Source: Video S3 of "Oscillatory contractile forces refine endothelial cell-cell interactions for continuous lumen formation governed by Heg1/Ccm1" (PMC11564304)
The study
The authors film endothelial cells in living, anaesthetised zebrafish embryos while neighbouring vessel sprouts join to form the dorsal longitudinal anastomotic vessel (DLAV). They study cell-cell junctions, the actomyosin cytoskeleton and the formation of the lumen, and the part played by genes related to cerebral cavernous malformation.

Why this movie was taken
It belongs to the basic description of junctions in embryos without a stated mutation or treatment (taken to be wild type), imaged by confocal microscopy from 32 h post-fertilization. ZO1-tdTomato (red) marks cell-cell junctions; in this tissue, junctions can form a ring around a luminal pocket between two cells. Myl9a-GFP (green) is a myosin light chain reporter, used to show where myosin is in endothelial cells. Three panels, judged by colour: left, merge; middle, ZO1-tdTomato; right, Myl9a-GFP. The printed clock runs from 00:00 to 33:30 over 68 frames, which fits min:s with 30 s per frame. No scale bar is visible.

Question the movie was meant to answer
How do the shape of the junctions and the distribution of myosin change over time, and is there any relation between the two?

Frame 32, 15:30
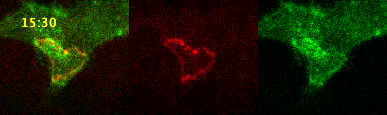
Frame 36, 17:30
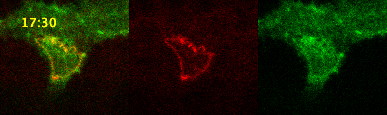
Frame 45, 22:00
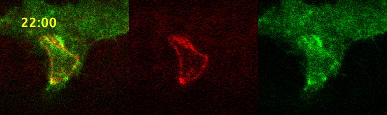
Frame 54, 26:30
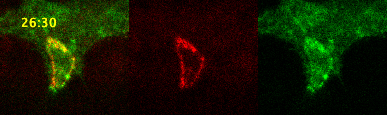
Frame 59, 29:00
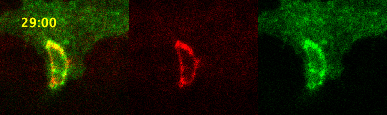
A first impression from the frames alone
The ring elongates along the stalk while it narrows across it. Seen: between 17:30 and 26:30 the ring loses nearly half its width, while its stalk-facing end moves down the stalk and its lobe-side end stays near the same level. The ring becomes roughly a quarter longer along the stalk. Only afterwards (29:00-32:00) does it shorten on that axis too. The notes describe narrowing but not this axial extension. Inference: this phase is an anisotropic, convergent-extension-like reshaping that turns the contact patch toward the sprout axis, and general constriction comes later. It might align a future luminal pocket with the sprout.

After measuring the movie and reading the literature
Junction ring narrows and swings toward the stalk
In one filmed junction ring between fish vessel cells, the ring narrows by about a third and its long axis swings to line up with the vessel stalk, while its stalk end slips back about a micrometre toward where it began and the ring itself barely gets longer.

In the one ring filmed here (1 of 1), the junction narrows and changes direction between 17:30 and 26:30, but hardly gets longer. A myosin cause is not established: my own test of it came out mixed, and tilt in depth cannot be tested in a 2D movie.

Horizontal width falls by 35% and area by 23% between frames 36 and 54. The stalk-facing end moves about 6 pixels down the stalk while the lobe end stays fixed. This gives 9-13% more length along the vertical axis by different methods, not a quarter. It is not drift: vessel edges on either side move slightly the other way, and the same test largely recovers an artificial shift.

The longest diameter does not change (43.3 to 43.9 px) and the fitted long axis gains 3%. The short axis loses 29% and the direction turns from 43° to 11° off vertical. Most of the apparent elongation is therefore loss of an oblique axis. The stalk end is also rebounding: it began lower, rose to its highest point at frames 37-40 and came back without passing its start. Constriction runs through the whole window, rather than following an extension phase.

The three sides differ. The lobe-facing side shortens by a third, the right by a tenth, and the left, stalk-facing side lengthens by a tenth. Myosin ranks in the same order during this window. After it, the lobe side still has the most myosin but shortens least. Over time, raw myosin goes with later shortening on the left and right sides but not on the lobe side, and only the left relation survives normalisation to the ring interior. The interior brightens too, so compaction or overlap may contribute. "Convergent extension" is not shown, since one contact cannot show neighbour exchange and area falls.

Other movies give limited support. A ring that narrows and comes to lie along the stalk appears in 2 of 4 opened, S1 measured and S6 by eye; in S1 it narrows and shortens first and extends later. S2 does not show it and S9 lacks a junction marker. Alignment of a future lumen was not tested.

Fig. 1H prints this ring at 18:00 and 24:00. The paper describes pulsed elongation and constriction and rings straightened along the vessel, but plots only area in what I saw. The nearest work, PMC6119192, already describes ring elongation along the vessel axis. What remains is a brief, measured turn of one ring while its area falls: a small detail of known behaviour.

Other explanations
1. Convergent-extension-like remodelling with active advance of the stalk pole, for instance by junction-based lamellipodia (about 15%). For: left arm +10%, stalk end +6 px, known junction elongation by JBL. Against: area -23%, longest Feret flat, stalk end never passes its frame-1 position. Neighbour exchange cannot be shown with one contact.
2. The ring tilts in depth so a wide face is seen edge-on (about 8%, untested). For: 2D movie, late brightening of interior and arms together. Against: left arm lengthens while the others shorten.
3. Stage drift (under 2%). Against: flanking vessel edges move slightly the other way.
4. Intensity or threshold effect (under 5% for direction; affects size, 9-13% by method). Three methods agree on direction.
5. Choice of window: start near a trough, so part of the lengthening is rebound within an oscillation. Compatible with, and part of, the best explanation.

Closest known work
Nearest: PMC6119192 (opened, passages). Junctional rings elongate along the vessel axis during DLAV formation through oscillating junction-based lamellipodia and convergence movement of cells. Same tissue and kind of ring. What is left as new: a minutes-long turn of the ring axis while area falls, with unequal change of its three sides, in one ring.
PMC8380458 (opened, passages): in about 34% of rasip1 mutant anastomosis events the ring elongates along the vessel axis but loses its lateral axis and collapses. Same geometry; a mutant failure.
PMC11550478 (opened, passages): cell rearrangement elongates the ring; Myl9a accumulates at locally constricting junctions. No axis-resolved measurement in passages read.
PMC11564304 (source, opened): oscillating constriction and elongation; area only.
PMC6240100 (abstract only): actomyosin must be restrained for endothelial rearrangement.
PMC4775222 (abstract only): new interfaces elongate in pulses in Drosophila, with real neighbour exchange.

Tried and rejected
Drift: rejected with flanking vessel edges and an injected shift; whole-panel phase correlation gave about zero throughout and was not relied on. Myosin as predictor of each arm's shortening: came out mixed, with the lobe arm and the period after frame 54 against it. High thresholds (k=8, and k=6 in some frames) broke the outline and were not used. Automatic S6 tip-tip ring segmentation failed and its numbers are discarded. S1 threshold lost the ring after frame 19; later values not used. The traced contour cuts sharp corners, so ends were remeasured by half-maximum edges. Supplementary figure pictures could not be opened.

